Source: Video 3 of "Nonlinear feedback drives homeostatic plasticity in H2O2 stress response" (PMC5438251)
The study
The authors grow budding yeast (S. cerevisiae) in the trapping cavities of a microfluidic device. Fresh medium flows continuously, so the external H2O2 level is controlled and not used up by the cells. They apply different H2O2 patterns over time and follow single dividing cells.

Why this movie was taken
It belongs to a series of step experiments in which cells are switched abruptly from H2O2-free medium to one fixed H2O2 dose. Here the dose is 0.6 mM, added at 300 min and kept on to the end. Left: phase contrast, no fluorescence shown; the strain is not stated for this movie. Right: a graph that builds up with time, with mean growth rate per cell in blue (volume increase of budded cells, µm3/min; the meaning of the shaded band is not stated for the movie) and external H2O2 in red (mM). Images are 3 min apart; the printed clock runs from 0 to 1200 min. White bar 5 µm.

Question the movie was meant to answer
How do the growth and appearance of the cells compare before and after a sudden step to 0.6 mM H2O2?

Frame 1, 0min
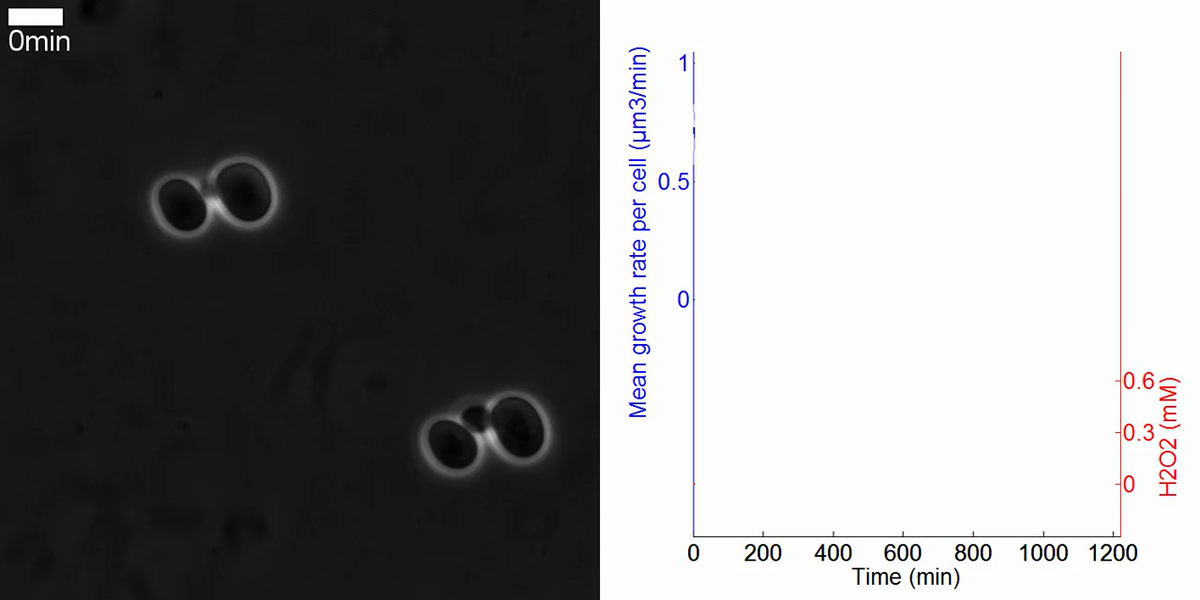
Budding yeast grow by polarized secretion: the mother directs vesicles of membrane and wall-building enzymes along actin cables into one bud, so most of the volume gained in a budded cell goes to the daughter, which separates after mitosis and cytokinesis. The four large cells here sit as two touching pairs, probably mothers with recently divided daughters. In one pair a small bud is wedged at the junction, so at least one cell has already passed Start and begun a new cycle; a faint, smaller body at the junction of the other pair may be another bud just emerging. The cells are smooth, evenly phase-dense ovals, as expected of intact, healthy yeast, and the growth trace starts near 0.7 µm³/min with no peroxide in the medium.

The step at 300 min will test the cells' peroxide defences. From other work, H2O2 crosses the membrane, oxidizes protein thiols and is removed by peroxiredoxins such as Tsa1, catalase and glutathione enzymes; oxidation of Yap1 keeps it in the nucleus, where it induces many of these genes. Because flow keeps replenishing the dose, cells cannot clear it from the medium. They must lower their internal level enough to resume growth, or stay arrested or die.

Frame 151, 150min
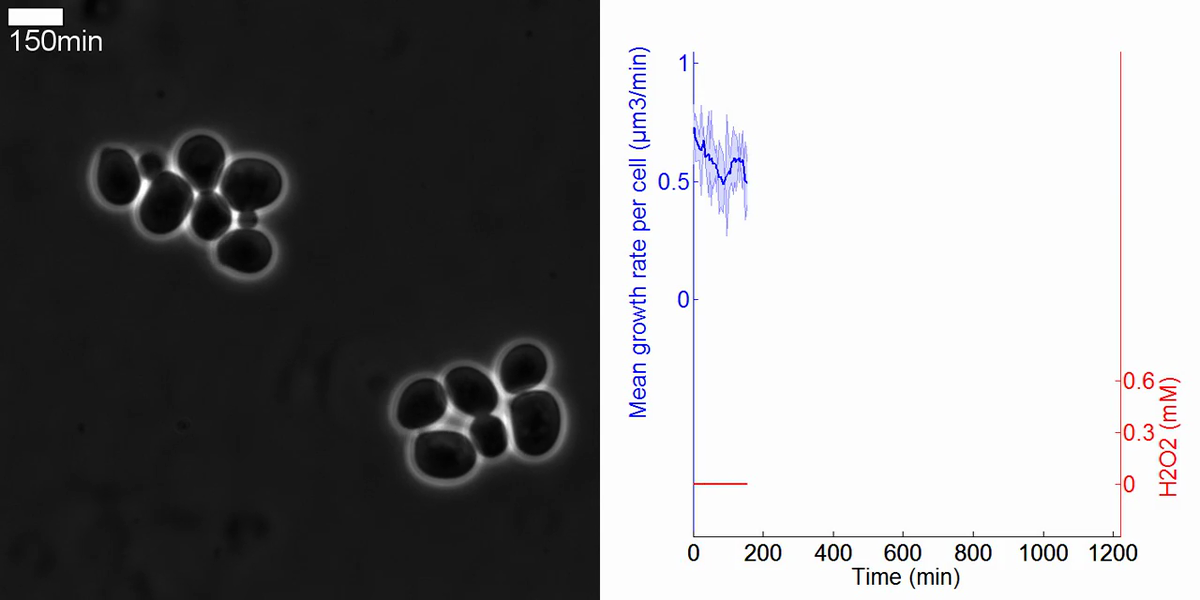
The cells are proliferating freely without peroxide, each budding cell repeating its cycle of Start, polarized bud growth and division. The faint body noted at the first junction was indeed an emerging bud: it is already substantial by 24 min and near full size by 51-75 min. New buds appear at around 50-75 min and several more follow, so the original four cells and their two buds have become about 14 bodies, including two tiny buds in the first cluster. The cytoplasm stays phase-dense, but the larger cells also show pale bodies, probably vacuoles, from about 12-24 min on in the second pair. These come into view, divide and change shape between frames, as vacuoles of active yeast do when they fuse, split and move.

Mean growth slips from about 0.7 to 0.5 µm³/min near 85 min, partly recovers to 0.6, then ends near 0.5. With so few cells and a broad band, this is probably cell-cycle variation rather than stress: the first two buds enlarged together, and the dip follows as new, small buds start. Smaller, first-time mothers joining the average could also lower it. Growth of roughly 0.5-0.6 is thus the baseline the peroxide step will challenge.

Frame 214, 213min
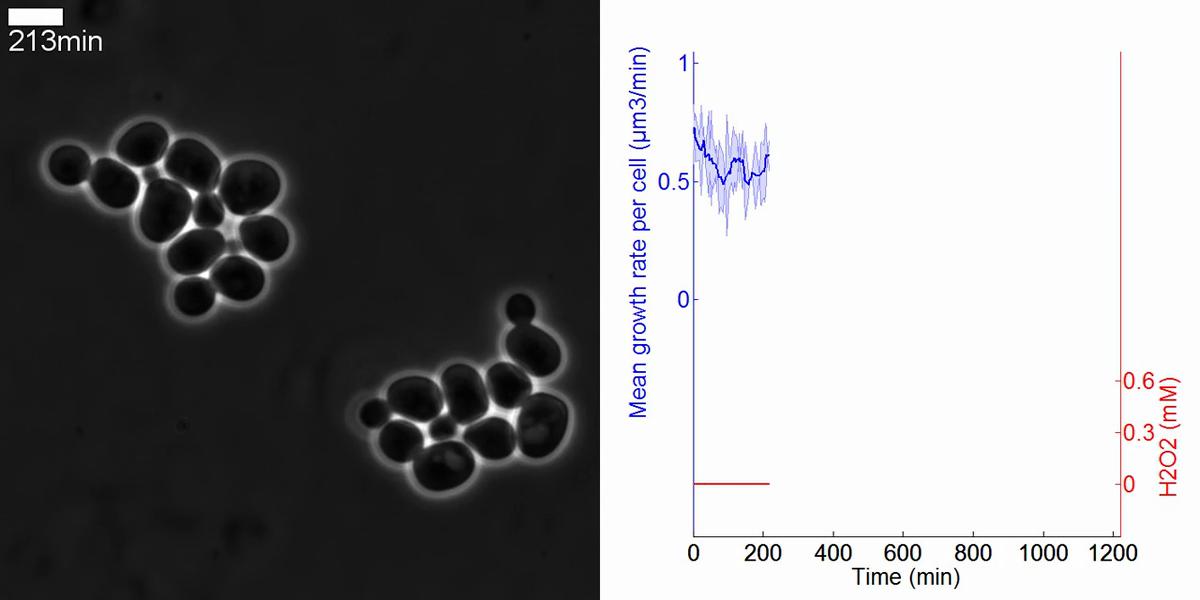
The cells are still dividing quickly and have fallen out of step with each other, as an unstressed, asynchronous population does. The 14 bodies, buds included, become about 24 in 63 min, equivalent to a doubling time of roughly 80 min. New buds appear at around 159, 171 and 192 min and later. A bud starting at the lower edge of the first cluster near 159-171 min is already a large sphere by 201-213 min, showing how fast secretion builds it. The tiny buds seen at 150 min have meanwhile reached near-daughter size.

Mean growth rises from about 0.5 to 0.6 µm³/min as these buds enlarge. It therefore oscillates without any peroxide, which supports cell-cycle variation over a steady decline.

The pale bodies, probably vacuoles, keep remodelling in several large cells. They are especially clear at 192-201 min in the largest cell of the first cluster, where two lie side by side, and less so by 213 min. Such bodies are part of normal, growing cells here, so their presence after the step would not by itself indicate damage; a change in their size or mobility would be more telling.

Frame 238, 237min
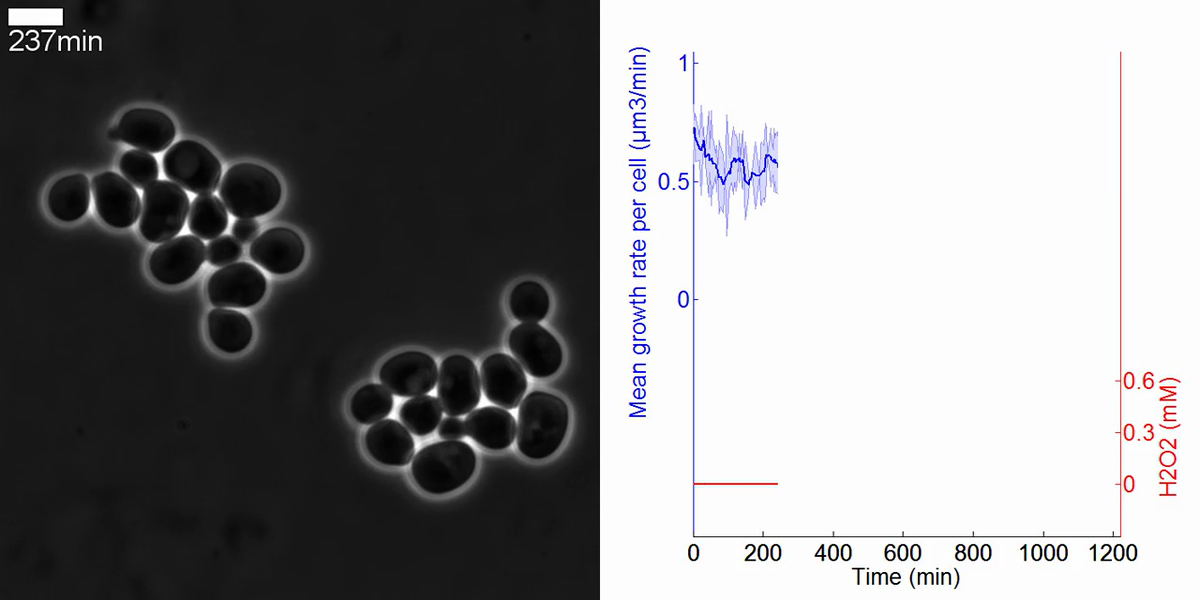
The population is still in unstressed growth, with new buds starting while older ones approach daughter size. In the first cluster, the two faint buds seen at 213 min become substantial. Another appears beside the right-hand cells around 225-228 min, and the topmost cell shows a small point by 237 min, probably a nascent bud. The second cluster adds a bud in its centre from about 222 min. The count rises from about 24 to 27 bodies, buds included.

The outermost bud of the second cluster widens from roughly 2.7 to 3.6 µm, about 0.6 µm³/min if spherical. That resembles the plotted mean, which eases only slightly to 0.57, so bud growth can account for most of a cell's volume gain.

Growing inner buds push their neighbours outward. Between 228 and 234 min the lowest cell swings around its partner, and a flat face between them suggests this pair has divided or is about to, though crowding alone could turn it.

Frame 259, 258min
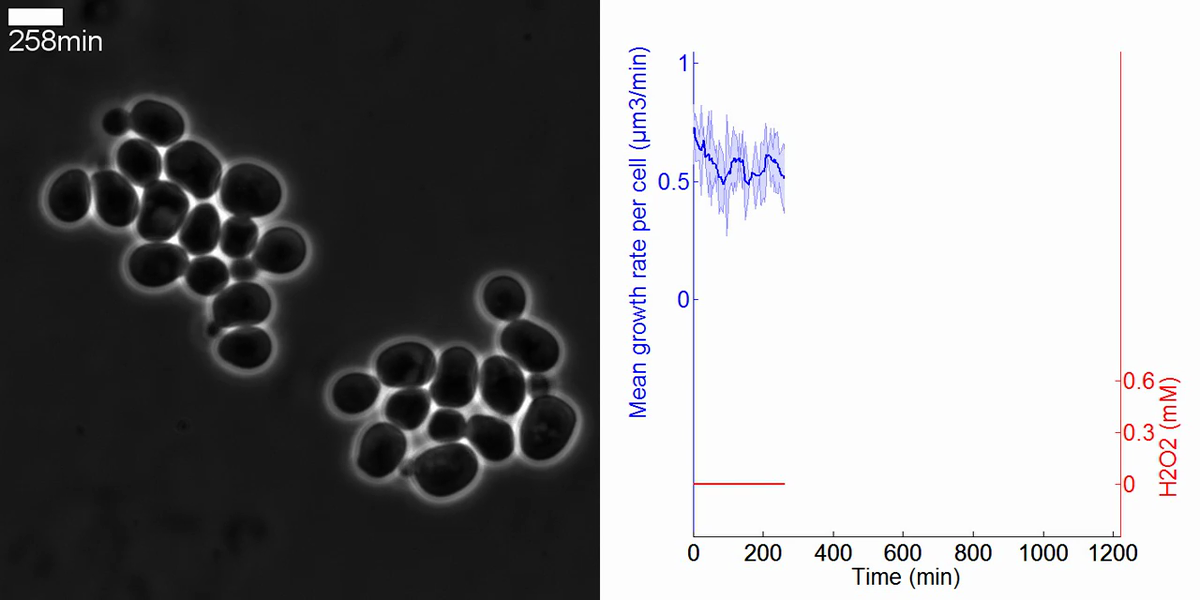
Several cells are passing Start close together while older buds keep filling, so the population approaches the step with many cells early in budding. The point on the topmost cell is confirmed as a bud and is now about 2.5 µm wide. Four more buds emerge from about 243 min on: one beside the right-hand cell of the first cluster, one at the junction of its lowest pair, and two in the second cluster by 258 min. The count rises from about 27 to 31.

The lowest-pair bud seems to come from the upper cell, close to its partner. This supports the earlier suggestion that they had divided, since a cell normally finishes one cycle before budding again. Rebudding beside the last division site is typical of haploid yeast, but the ploidy here is unknown.

Mean growth eases from about 0.57 to 0.52 µm³/min, probably because newly emerged buds still add little volume. The dip stays within the earlier peroxide-free swings.

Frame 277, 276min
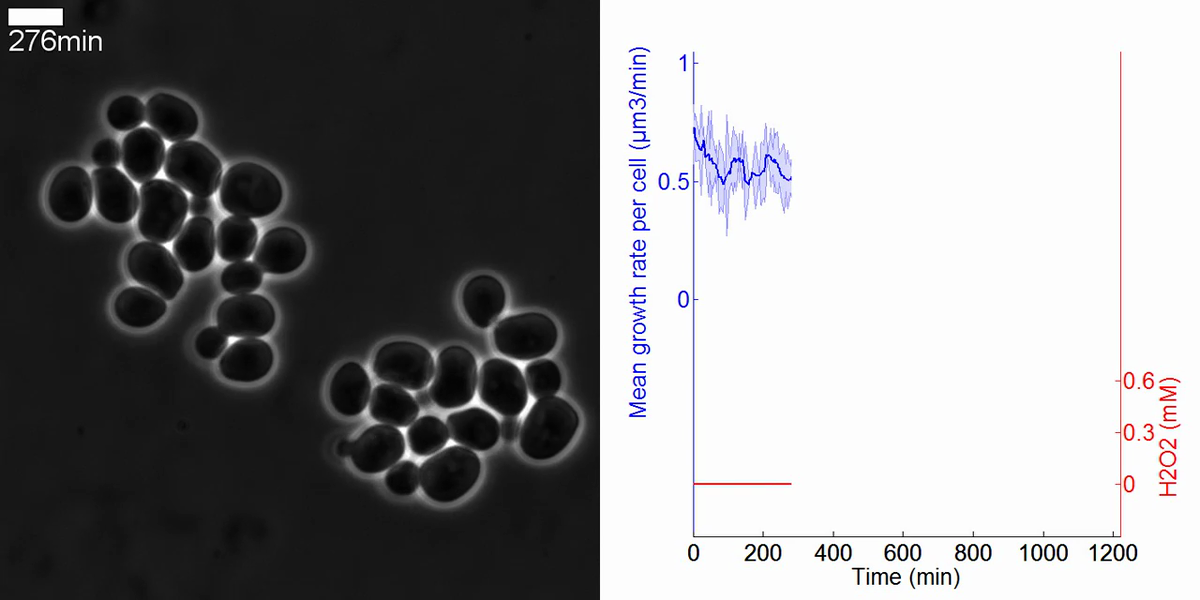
The unstressed population is still sending cells past Start, so even more of them will meet the step with small buds. Five new buds become visible, taking the count from about 31 to 36: two in the first cluster and three in the second. The lower-left cell of the second cluster shows the sequence clearly, with one pole drawn into a point by about 264 min and a distinct bud there by 270-273 min, as expected when secretion and wall building focus on a single site.

The lowest-pair bud widens from roughly 1.3 to 2.8 µm. It now sits in the notch between both cells, so my assignment to the upper one is less secure.

Between 267 and 270 min, a near-full-size daughter or bud of the first cluster swings outward around its neighbour, probably as growth pressure is released at a flexible contact.

Mean growth levels off near 0.51 µm³/min, consistent with many buds still being small. Peroxide remains absent.

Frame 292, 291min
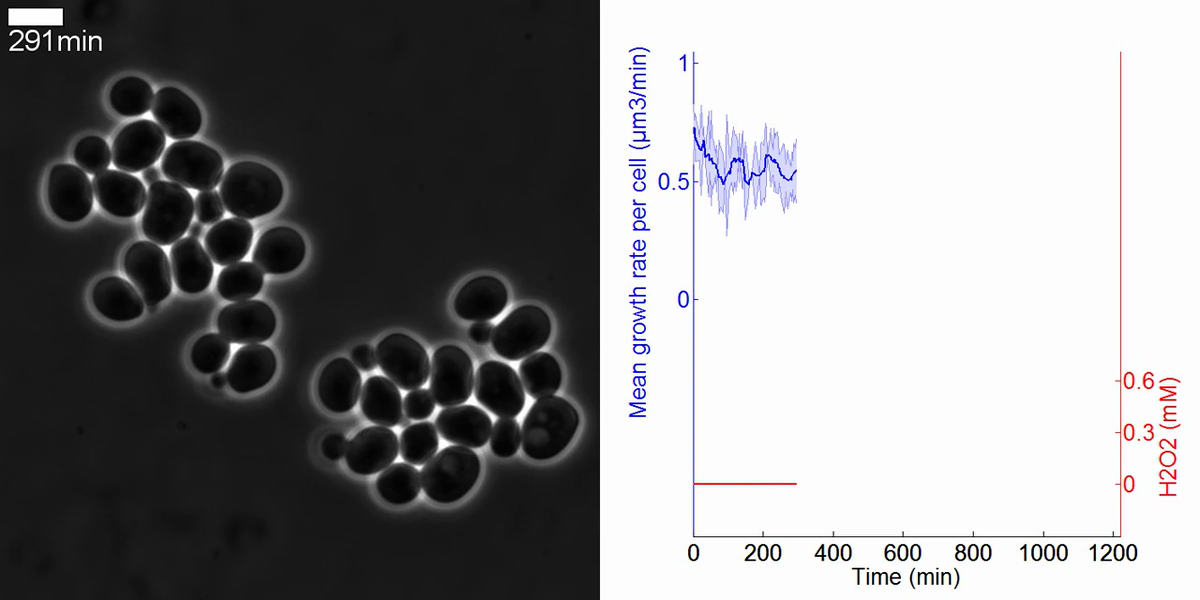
The unstressed population is in a wave of budding, and its growth is picking up as the buds that started earlier fill. About six new buds become visible, four in the first cluster and two in the second, taking the count from about 36 to 42.

One of them, on the lowest cell of the first cluster, appears near 282-285 min and is distinct by 288 min. Since a cell normally carries one bud per cycle, the older bud in the notch probably does belong to the upper cell. That strengthens the case that this pair had divided and both cells re-entered the cycle. The notch bud widens from roughly 2.8 to 3.5 µm, about 0.7 µm³/min if spherical.

Mean growth rises from 0.51 to about 0.55 µm³/min, as expected if the earlier dip reflected small buds. Pale, probably vacuolar bodies are clear in the largest cell of the second cluster, still without peroxide. Many cells will therefore meet the step with growing buds.

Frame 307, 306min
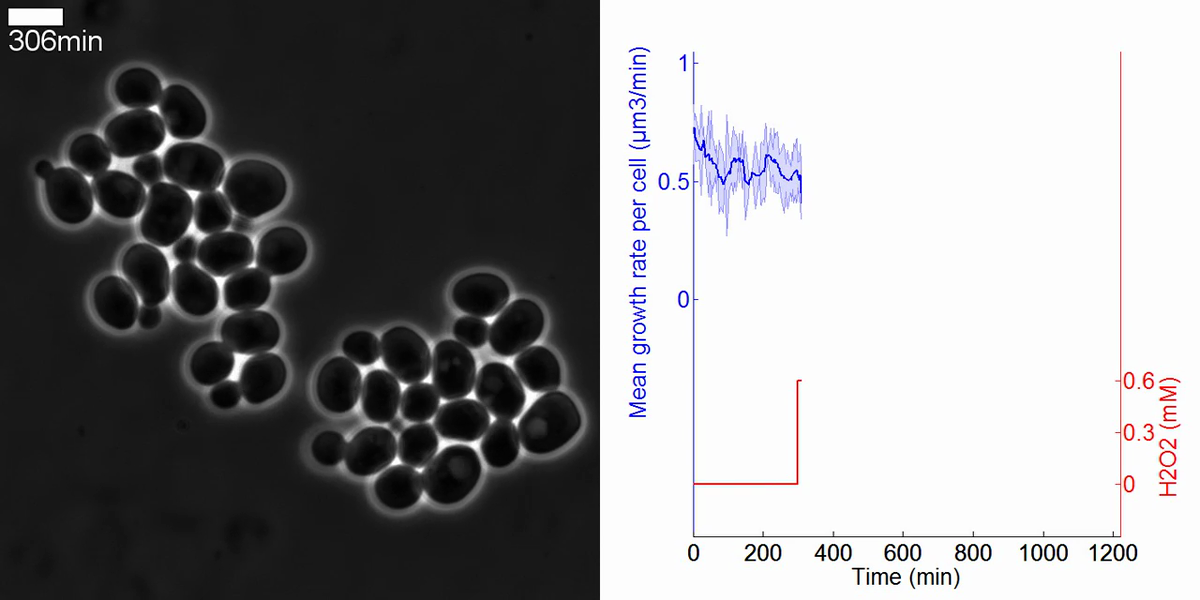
The peroxide has just arrived, and the cells have not visibly stopped: buds already under construction keep filling while the first hint of slowing appears. The plotted H2O2 steps to 0.6 mM at about 297-300 min, so this frame is only minutes into exposure. The newest bud on the lowest cell of the first cluster still widens, from roughly 1.3 µm at 291 min to 2.7 µm now. A bud on the leftmost cell appears by 297 min, essentially before the dose. Two others become visible around 303-306 min, one below the largest cell of the first cluster and one within the second; both cells had probably passed Start before the step. The count is now about 45.

Mean growth turns down from about 0.55 µm³/min at 295 min to about 0.47 at the end, and the band drops with it. This is slightly below every earlier value of the mean. It fits early thiol oxidation beginning to curb growth before Yap1-driven defences could build up, although a swing this small would not be decisive alone. Pale bodies show in more cells and change shape between frames, though similar ones preceded the peroxide.

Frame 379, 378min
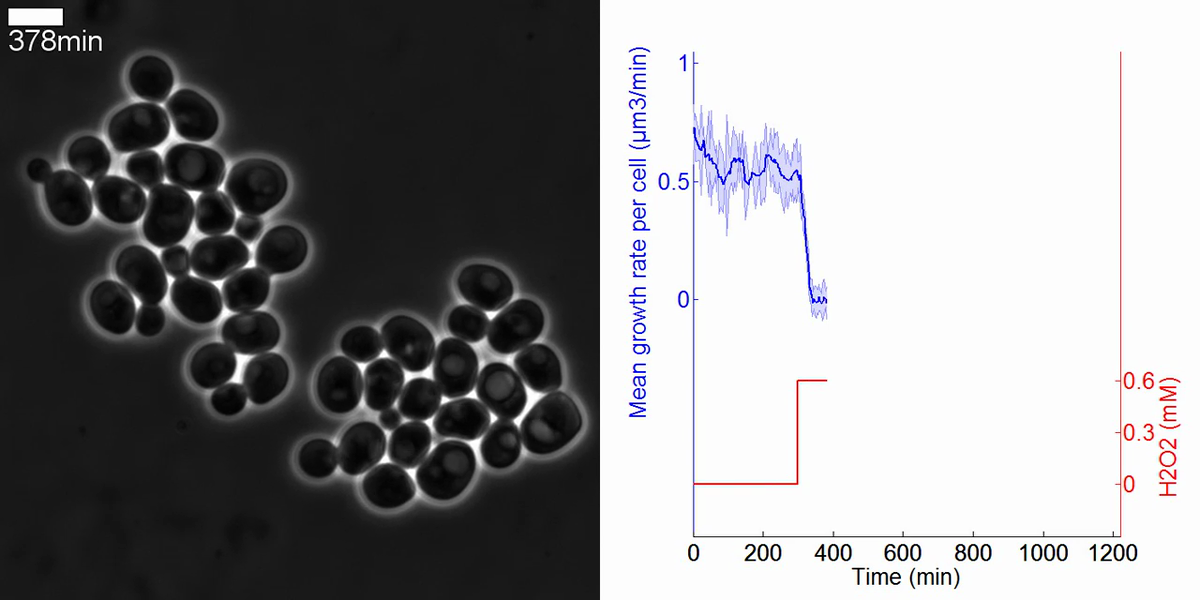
The cells have gone into a near-complete growth arrest under sustained peroxide. Mean growth falls from about 0.5 µm³/min to zero by roughly 335-340 min and stays there, so the downturn at 306 min was the real onset. Buds started before or around the step fill briefly, then stall: the one on the leftmost cell stops near 2 µm, and those below the largest cell of the first cluster and inside the second stay small from about 330 min. I see no new buds. The narrow band around zero suggests a fairly uniform stop, whatever the bud's size.

Such speed points to direct inhibition, probably oxidized glycolytic enzymes, blocked translation and disrupted actin-guided secretion; in other work, H2O2 slows both initiation and a later step of translation in yeast (PMC8231629). The cells remain intact and phase-dense, so this could be protective arrest or early loss of viability.

Internal membranes keep moving after growth starts to fail. The pale bodies, probably vacuoles, are curved or lobed around 312-330 min in several cells of the second cluster and still reshape within minutes; by 342-366 min most have become one or two large, round, clearer bodies. Fusion or swelling with little further division would explain this. From about 366 min they hold their shape between frames in most large cells, so vacuole movement slows after growth does. About 80 min in, no recovery is visible.

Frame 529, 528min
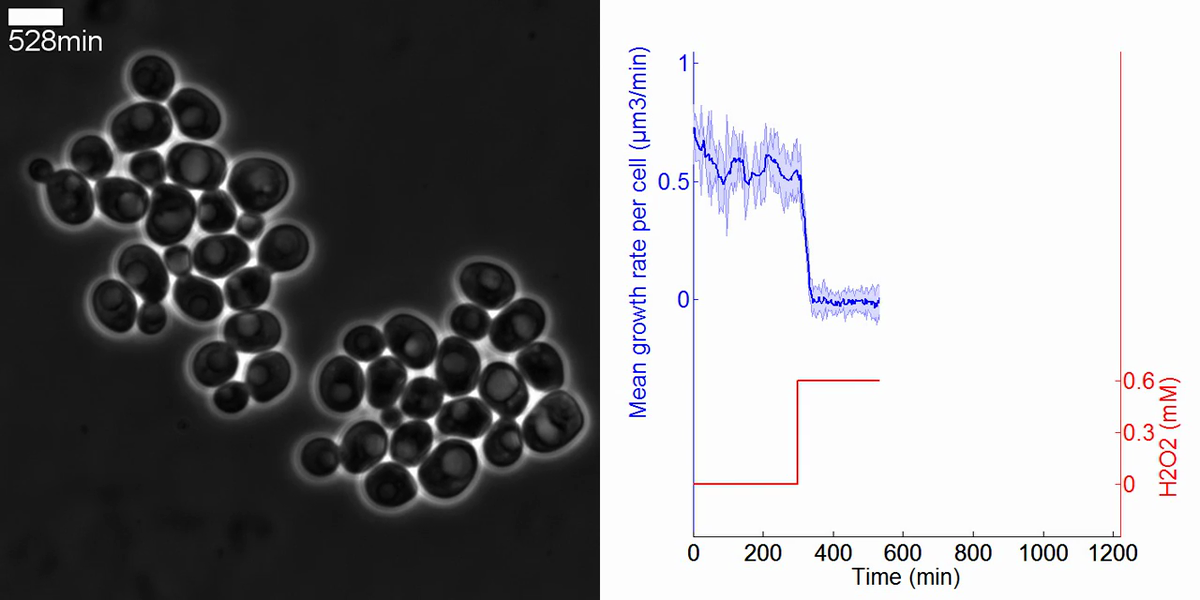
The cells stay in full arrest, and defences that should have had time to build up have not restored growth. Unstressed, the population would have doubled almost twice in these 150 min. Instead I see no new buds, the small buds are still stalled, and the neighbours keep the same arrangement because nothing is growing to push them. Mean growth sits at or just below zero, too close to the noise to claim shrinkage. In other work, Yap1 targets are induced within tens of minutes, so 0.6 mM probably exceeds what these cells can scavenge, or has damaged the machinery needed to make the defences.

The interior changes slowly. Vacuole-like bodies no longer reshape within minutes, but over hours they become sharper-edged and more prominent in many cells. Two stalled buds in the first cluster turn clearly paler, and the interiors of most other cells also begin to lighten slightly while the medium does not, perhaps through vacuole expansion or loss of dense cytoplasm. No cell visibly bursts. Internal rearrangement does not prove viability, and phase contrast cannot separate dormant cells from dead ones with intact walls.

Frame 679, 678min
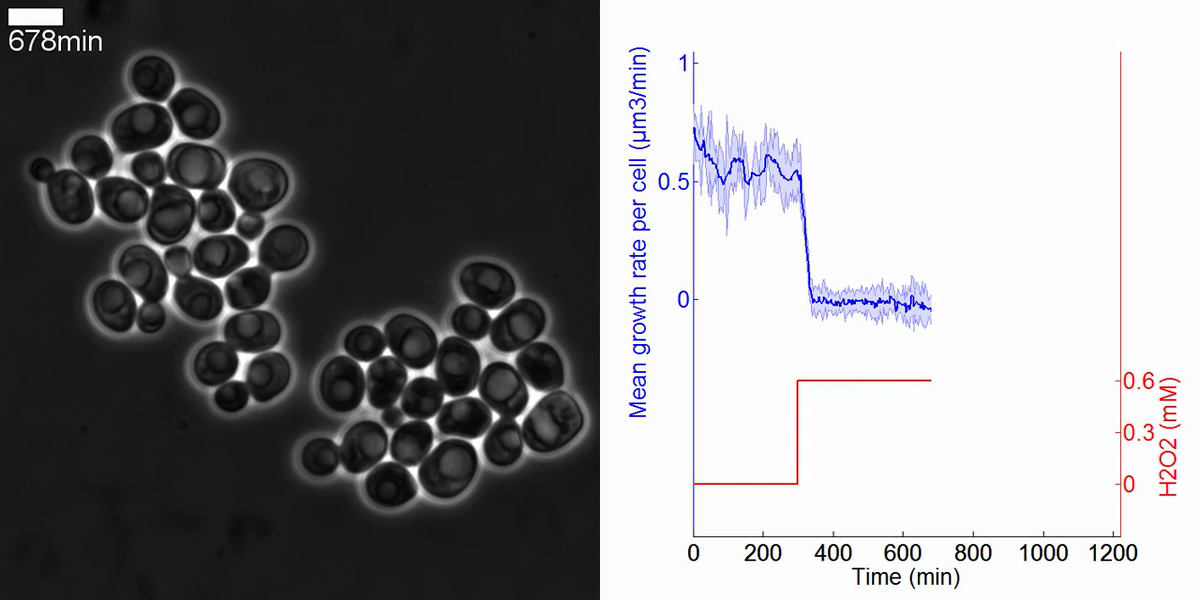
The cells stay arrested more than six hours into peroxide, and the arrest now looks less like a pause before adaptation. I see no new buds, the stalled buds are no larger, and neighbours keep their contacts. The main change is a gradual loss of phase darkness across the population: most cells, strongest in the first cluster, become paler inside while the medium stays constant. The typical interior, darker than the medium at 378 min, is now slightly brighter than it. Less dense cytoplasm, enlarging vacuoles or both could do this; in several cells of the first cluster the vacuole-like body does widen.

These bodies otherwise barely move, and their rims sharpen. Before the step similar bodies reshaped within minutes, so the near-still interior suggests very low metabolic activity: a stiffened, energy-depleted cytoplasm, as seen in starved yeast in other work (PMC4850707), or death with the wall intact.

Mean growth drifts slightly below zero, to about -0.03 to -0.04 µm³/min, and its band widens after about 580 min. At that rate a cell would lose only a few µm³ in 100 min, too little to see here, so slow water or solute loss is possible but noisier outlines could explain it equally well. No cell visibly lyses.

